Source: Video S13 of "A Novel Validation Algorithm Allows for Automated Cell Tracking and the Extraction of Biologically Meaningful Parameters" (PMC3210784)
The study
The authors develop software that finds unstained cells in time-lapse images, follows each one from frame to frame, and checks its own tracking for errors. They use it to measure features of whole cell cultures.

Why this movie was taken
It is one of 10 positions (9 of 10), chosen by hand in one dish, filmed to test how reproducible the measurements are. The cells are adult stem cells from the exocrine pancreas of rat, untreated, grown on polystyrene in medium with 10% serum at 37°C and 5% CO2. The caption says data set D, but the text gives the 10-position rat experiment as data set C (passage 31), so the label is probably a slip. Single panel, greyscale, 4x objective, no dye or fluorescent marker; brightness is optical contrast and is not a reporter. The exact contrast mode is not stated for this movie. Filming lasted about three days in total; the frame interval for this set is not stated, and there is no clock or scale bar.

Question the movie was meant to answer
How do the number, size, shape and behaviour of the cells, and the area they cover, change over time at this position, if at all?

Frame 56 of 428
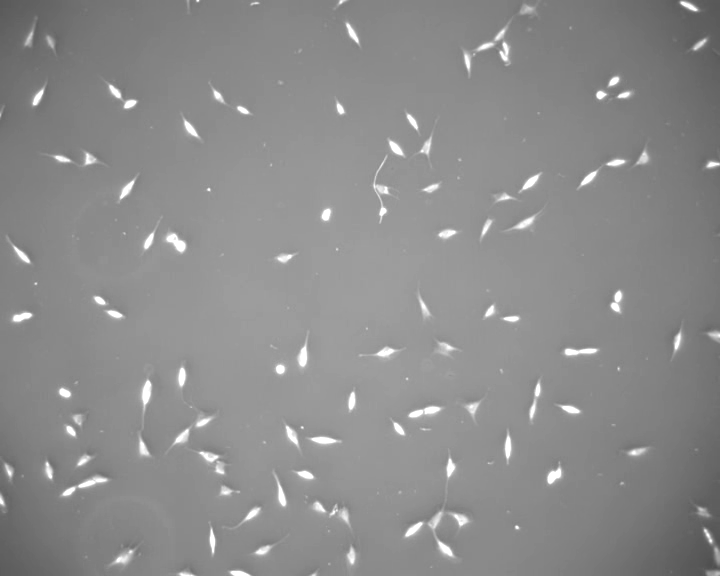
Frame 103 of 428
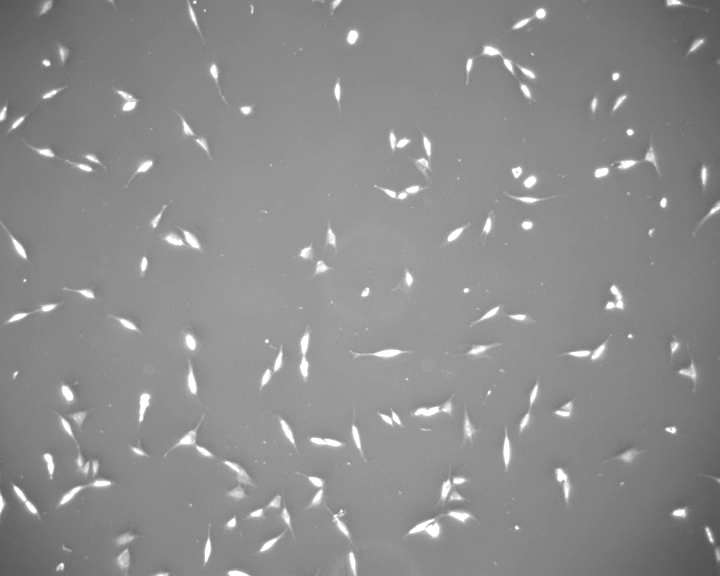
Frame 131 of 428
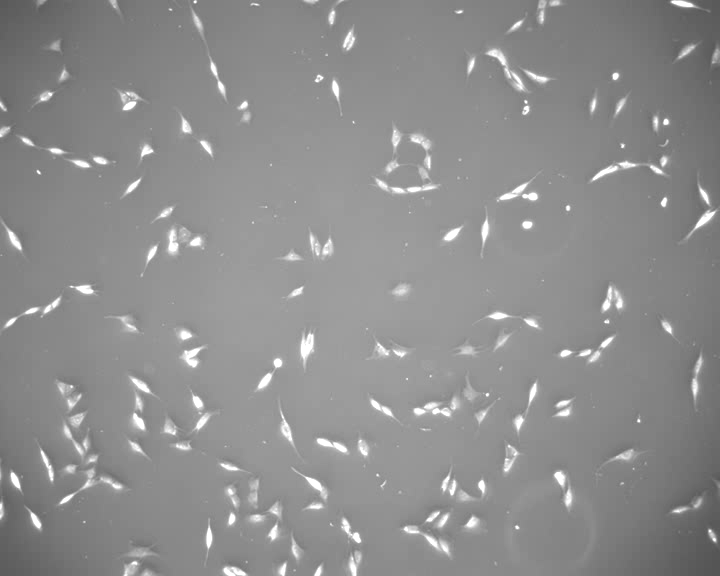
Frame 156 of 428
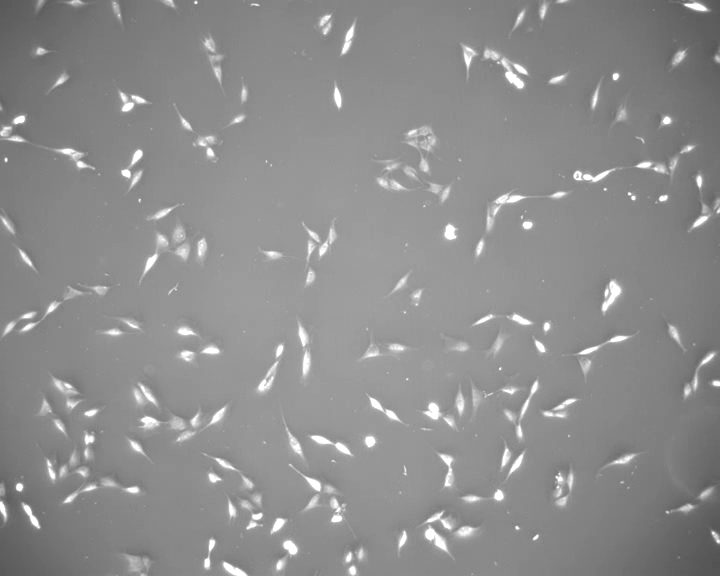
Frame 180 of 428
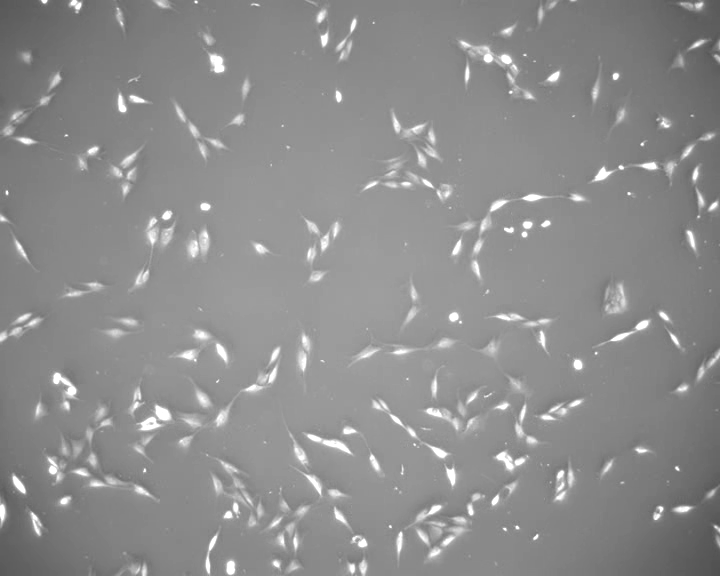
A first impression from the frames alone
A visible sister pair rounds together one generation later, while a nearby pair divides out of step. The sparse early frames allow parentage to be followed tentatively. The leftmost spindle is two-lobed around frames 49 to 56 and becomes two neighbouring spindles. Both of these are round at frame 123. The next cell along rounds at frame 37 and is two cells by 49. One of its daughters looks newly divided at 123, but the other is still a spindle then and rounds only at 135. Inherited timing may therefore be tight in one pair and loose in another. The first pair gives an approximate cycle of 65 to 75 frames, or about 11 to 13 hours only if the frames evenly span three days. This directly tests the inheritance explanation for the later mitotic waves.

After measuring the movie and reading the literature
Sister cells usually divide at nearly the same time
Two daughters of one rat pancreatic stem cell rounded up to divide within one frame (about 10 minutes) of each other some 12 hours after their birth, while a neighbouring pair was about two hours out of step; both gaps lie within the spread of sister gaps that the source paper already plots for these cells.

The first reader saw two neighbouring families at the left edge of a sparse culture and thought one pair of sisters divided in step and the other did not. Both (2 of 2) check out. The leftmost mother rounds at frame 46 and splits; her daughters remain joined end to end and round at frames 121 and 122. The next mother rounds at frame 36; one daughter rounds at about frame 118, the other at 132. The paper's time axis for this experiment ends near 71 hours (Fig 13B), so a frame is about 10 minutes and the gaps are about 10 minutes and 2.3 hours.

Two pairs cannot show inheritance: the faster cell of the second family rounded only three or four frames before the unrelated first pair. I therefore built sister pairs automatically in three of the ten positions and checked each by eye. In 36 resolved pairs the median gap was 4.5 frames, with 25 of 36 within an hour. Shuffling partners within movie and birth-time group gave 11 frames (p=0.0004); in this movie alone, 5 against 9.5 (p=0.037). Independent sisters filmed with the same cut-off would give about 12.5.

Several results weaken this. Sixteen of 52 candidates were rejected, ten of them with large tracker gaps, and my corrections were not blinded; restoring the rejects lowers the sister correlation from 0.82 to 0.53, still above chance (p=0.02). One accepted pair was 42 frames apart. The nearest unrelated controls are few: 13 cell pairs from four family pairs, median 10 frames against 4 for sisters (p=0.03 by family), and 5 of those 13 were within an hour.

The gaps look like one peak with a tail, so no separate tight and loose classes are needed; a 14-frame gap lies in the tail (4 of 36 were 12 or more). Separation of sisters did not predict their gap. Inherited cycle length is the best explanation, but it is inferred. In the next generation the first family's four cells round within about five frames while the second family's four have not yet divided. That fits lineage memory, in two families only. Cousin correlations and the link to later mitotic waves were not tested.

The source paper already reports the effect: it defines 'sibling symmetry' and plots a histogram peaking below one hour with a tail of several hours (sets A and B). Both pairs fall inside it. Sister correlations are well known elsewhere: 0.73 in colon cancer cells (PMC6299096), and long-range lineage correlations (PMC7018508). What is left as new is only an unrelated-cell control in three set C positions. The finding is real but ordinary.

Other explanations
1. Local environment or contact synchronises neighbours, about 10% as the main cause. For: pair 1 stayed joined; pair 2's faster cell rounded within 3-4 frames of it; 5/13 close unrelated cell pairs divided within 6 frames. Against: sisters under 80 px apart have a median gap of 4 frames (25/35 within 6), while unrelated birth-matched cells under 80 px differ by a median 10 frames in division time (13 cell pairs from only 4 family pairs; p=0.01, or p=0.03 counting each family pair once); with births within 30 frames, 11.5 (24 cell pairs from 8 family pairs; family-level p=0.0006). Sister separation does not predict the gap (Spearman -0.06, p=0.73, n=36). Sisters are usually nearer each other than these controls, so very short-range contact is not excluded.
2. Chance, under 3% for the group result (permutation p=0.0004). For pair 1 alone it cannot be excluded: about 5% of birth-matched unrelated pairs divide within 1 frame.
3. Selection of short-gap pairs, about 5% as the whole explanation: the censored simulation gives 12.5 frames, not 4.5, and restoring the rejected pairs weakens but does not remove the effect.
4. Wrong parentage of these two pairs, under 3%: both seen as isolated couples from division onward.
5. Two classes, tight and loose, about 5%: the hourly histogram is 24, 8, 2, 0, 1, 0, 0, 1, one peak with a tail; 36 pairs could not show a rare second class.
6. Persistent intercellular bridge, about 5%: thin links are seen but cannot be told from contact at 4x.

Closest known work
Nearest: PMC3210784 (source, opened; text passages and Figs 9, 11-13): same cell type and measure, sibling differences mostly under 1 h. Left as new: only an unrelated-cell comparison and 36 pairs from three set C positions.
PMC6299096 (opened, passages): colon cancer cells, sister intermitotic-time correlation 0.73 (80 pairs), cousin 0.34; unrelated cells at similar distances do not share fates to the same degree. Same finding in another cell type; its proximity control concerns fate.
PMC7018508 (opened, passages): sister and cousin cycle-length correlations up to second cousins, explained by inherited size and cycle speed, with random-pair and spatial checks and a treatment of censoring bias.
PMC7594744 (opened, passages): mouse ES sisters stay joined by bridges that pass cytoplasm, and exit naive pluripotency at correlated times. A lead for the bridge idea, but about fate exit, not mitosis timing.
PMC12271079 (abstract only): model of lineage cycle-time correlations.

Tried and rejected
Raw automatic lineages from round-object detection gave many false divisions, from rounded floating cells and swapped tracks, and were replaced by a stricter version requiring two offspring and eye checks of every candidate strip. Tracker times were corrected by eye, unblinded, e.g. pair 1 was 115/123 and is 122/121; times outside densely viewed stretches are good to about 2 frames. Sixteen crowded or ambiguous candidates were left out of the main test and restored as a sensitivity check. Contact as a predictor of synchrony: no correlation. Two discrete classes: not seen. Selection by observation length as the whole cause: simulated and rejected. A literature search for the authors' other sibling-tracking papers found nothing relevant. Mitotic waves, and full founder trees with cousin correlations, were not analysed. A folder 'other12' was present in the sandbox but not used.

